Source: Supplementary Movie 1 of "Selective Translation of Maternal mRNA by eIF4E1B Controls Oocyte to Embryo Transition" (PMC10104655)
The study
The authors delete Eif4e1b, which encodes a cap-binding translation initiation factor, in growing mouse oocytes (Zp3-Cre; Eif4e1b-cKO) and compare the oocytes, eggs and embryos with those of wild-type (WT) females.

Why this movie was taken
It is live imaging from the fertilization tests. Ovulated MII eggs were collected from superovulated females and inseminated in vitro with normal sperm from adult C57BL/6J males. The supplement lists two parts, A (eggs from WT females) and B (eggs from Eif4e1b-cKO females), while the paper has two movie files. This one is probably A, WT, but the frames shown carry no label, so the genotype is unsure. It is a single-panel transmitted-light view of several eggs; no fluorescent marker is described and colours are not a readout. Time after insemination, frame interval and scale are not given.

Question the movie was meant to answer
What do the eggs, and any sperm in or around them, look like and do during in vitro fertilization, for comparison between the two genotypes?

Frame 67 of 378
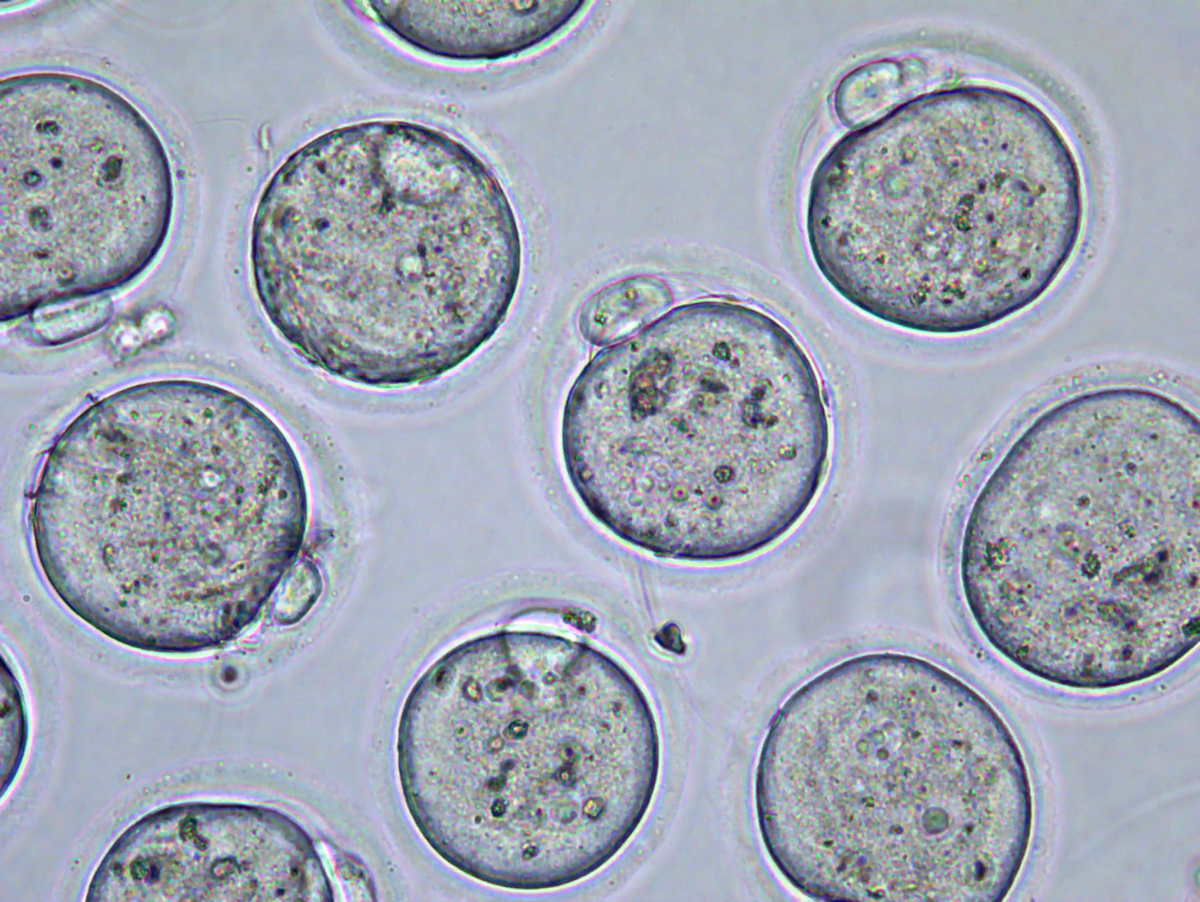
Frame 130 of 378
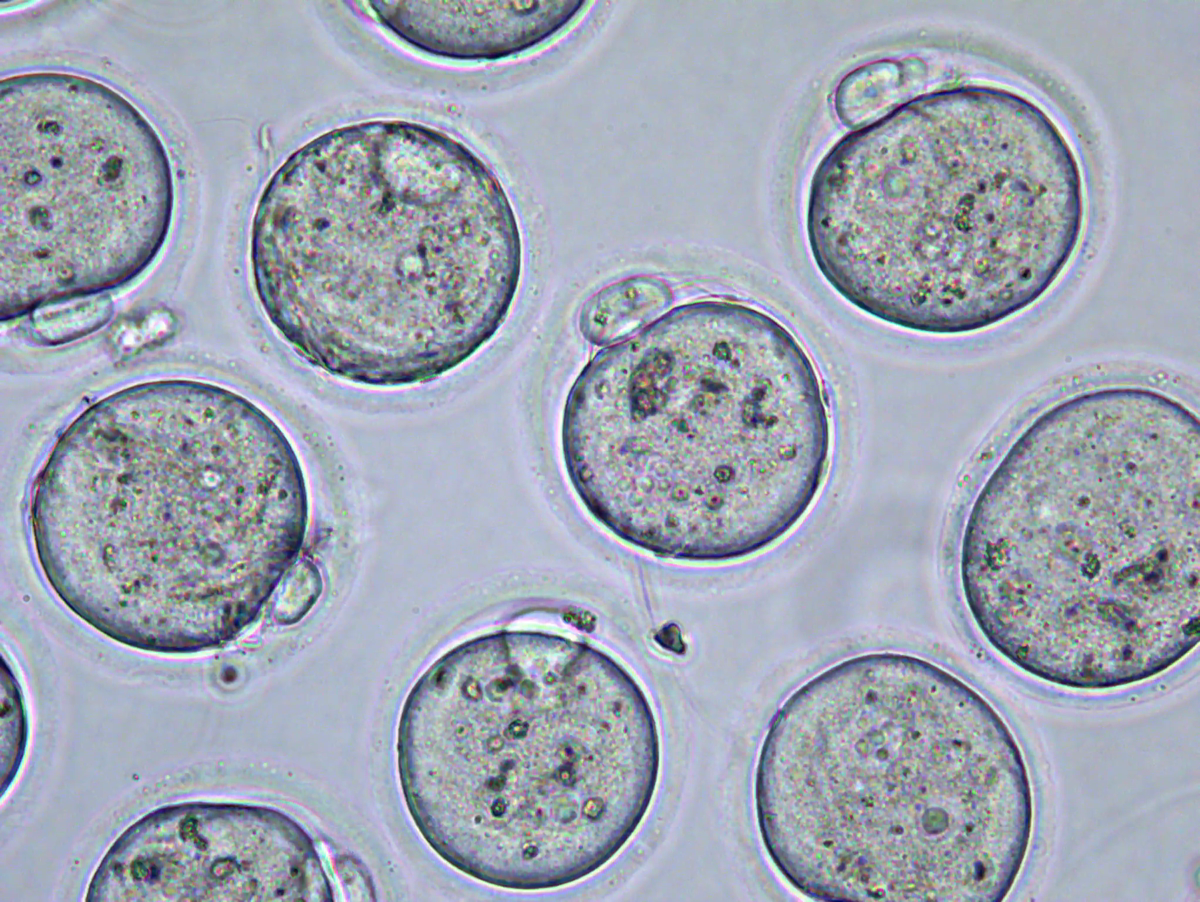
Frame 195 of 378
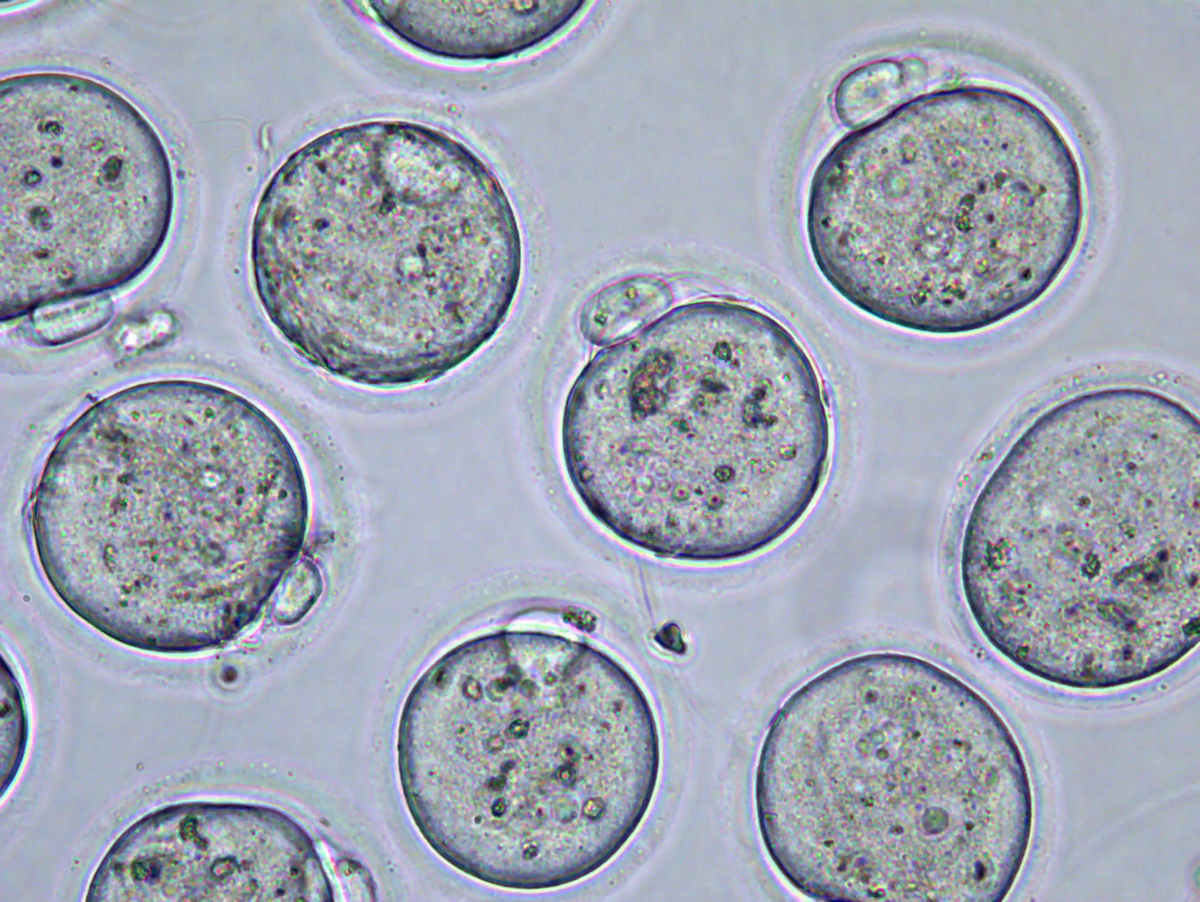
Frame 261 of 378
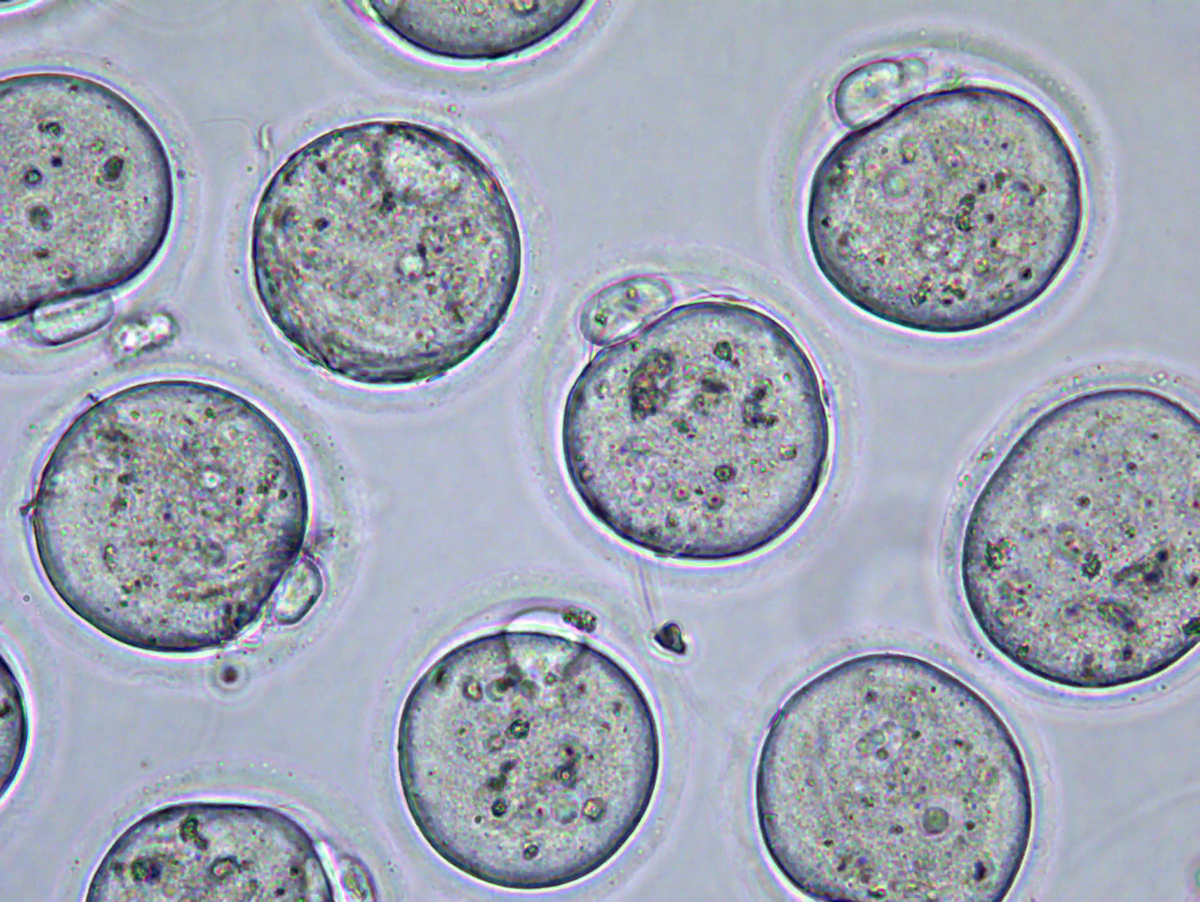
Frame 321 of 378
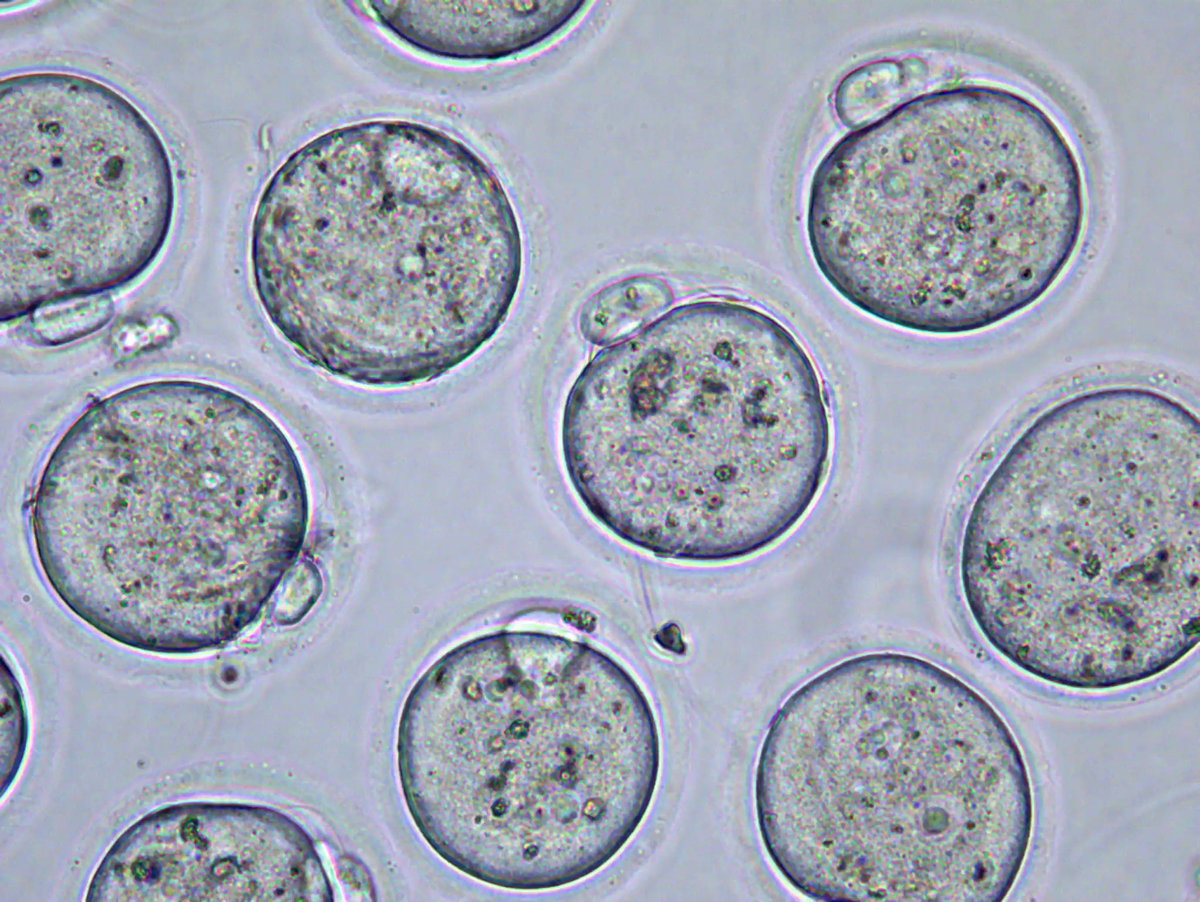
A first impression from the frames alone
Flagellar beating comes in bouts, and the quiet spells fall near the arrival and the glide of the probable second sperm head. Seen: the kymograph trace oscillates strongly for most of frames 20-235. It goes nearly flat around frames 87-98, when the notes have the oval body coming to rest. After about frame 245, near the end of its glide, the trace sits closer to the egg with smaller swings, apart from a short burst near frames 270-280 and a partial return later. The notes say beating does not decline in any lasting way, but at this line it clearly changes regime. Inference: the two sperm may interact mechanically, the beating sperm may have shifted or become more tightly held, or bout-like hyperactivation may be under way. A decline before fusion arrest is possible but unsupported, because motion persists to the end.

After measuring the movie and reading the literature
Sperm tail shifts along egg, not bouts
In one mouse egg, a trapped sperm tail that seems to stop and start along one line of pixels mostly changes where it beats along the egg edge, with at most a small overall decline and no proven link to a second sperm.

The egg at the left of Movie 1 holds at least one sperm in the gap between egg and zona, with a tail that beats to the end of the recording. The first reader saw one kymograph line go quiet near frames 87-98 and after 245, and suggested bouts tied to a second sperm head.

The local change is real. In the margin sector the tail crosses (190-206 degrees), motion falls from 18.6 to 12.5 in 87-98 and to 9.9 in 245-268, recovers to 20.1 in 269-281, then falls to 8.7. Most of it is relocation: the neighbouring sector moves oppositely (r = -0.73), and contact shifts from about 192 to 185 degrees and back. In all 3 claimed windows the local drop is 30-51%, but the whole-rim drop with the second body left out is only 3%, 10% and 12%.

Some results went against a pure relocation. A modest decline of 10-12% remains after frame 245, partly in the tail over the egg; an earlier sum that looked flat included the second body. The opposed pattern is clear in 1 of 5 active eggs. Depth was not measured.

A gliding dark body exists: seen in frames 1-31, again from 88, near 216 degrees, reaching 227 by 256. Four of 5 relocation episodes begin near one of its detected changes, but that is not beyond chance (p = 0.10), and one match is only fading at a fixed position. The longest episode has no body, and the slow glide starts while the local beat is strong. A nudge in one episode is possible; a link is not shown, and no DNA stain shows it is a head.

Two genuine but partial lulls occur at other times, 177-181 and 322-328. Both fall near displacements of a pinned body, a post hoc match with one counterexample. Reductions of about 3 s are already described for sperm on zona-free mouse eggs (PMC4990900), and erratic beating, hopping and sliding in the perivitelline space in PMC12894720.

The source paper shows sperm accumulation but, in the text and figures read, does not analyse beating. A useful by-product: Movie 1 has vigorous sperm motion in about five eggs and Movie 2 in none, while Figure 3D gives about 1-2% of WT and 51% of cKO eggs with multiple sperm. Movie 1 is therefore probably the cKO (inference; neither file is labelled).

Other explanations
(a) The second body pushes or restrains the tail. FOR: 4 of 5 relocation episodes start near a body event as my detector defined it; body speed against 190-206 share gives r -0.38 within 119-258 with no equal circular shift. AGAINST: the 4-of-5 count is not beyond chance (null mean 2.2, p = 0.10), and the 154-168 match is the body fading from detection, since its position stays near 216 deg; the longest episode (282-368) has no body; the slow glide begins at 204-216 while the share is 0.69-0.81; presence against share r 0.47, p 0.08; the r -0.38 result rests mainly on one jump at 244-248. Undecided, about 0.2 for at least one episode. Identity as a sperm head untested.
(b) A real, small fall in beating after 245 (10-12%), by vigour or focus of the tail: seen, cause not testable here; about 0.3, compatible with relocation.
(c) True bouts (large on-off changes) in the claimed windows: about 0.05.
(d) Decline before fusion arrest: motion continues to frame 378; about 0.02.
(e) Stage drift or repeated frames: about 0.02.

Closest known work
PMC4990900 (opened at searched passages), zona-free mouse eggs: three beating modes; beating often drops for about 3 s and is then restored, before a definitive stop. Same: reversible reductions in egg-bound mouse sperm. Different: no zona, calibrated time, fusion followed.
PMC12894720 (opened at searched passages), zona-intact mouse eggs: non-fertilizing sperm fully in the perivitelline space beat vigorously or erratically, pivot, hop or slide. Same: confined tail with changing contact, gliding heads. Different: genotype; no test of one sperm affecting another in the passages read. This is the nearest paper; what is left over is only an untested tail-to-neighbour link in one egg.
PMC4354980 (not opened; title and abstract opening): episodic rolling and transient attachment of free mouse sperm.
PMC7696028 (not opened; title and abstract opening): perivitelline accumulation after loss of a sperm integrin.

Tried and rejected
First body tracker jumped onto the pinned spot; its p of 0.0 was discarded and the range limited. The flat 172-232 deg total was replaced by a body-free sector, which revealed the 10-12% decline. A reported contact-swing measure by dark-pixel centroid was mixed (4.1, 4.2, 3.6, 3.4, 5.3, 3.6, 3.6, 3.7 deg) and shows no fall in the claimed windows, but is mixed with the shift itself. Drift and duplicates rejected; an internal object in the same egg was checked and is not the gliding body. Not run because the data cannot give it: DNA label, high-speed or 3D imaging, seconds and microns. Five searches (16, 17, 18, 22, 28) showed no paper on perivitelline sperm pausing one another in the titles and openings returned; that is not proof of absence.

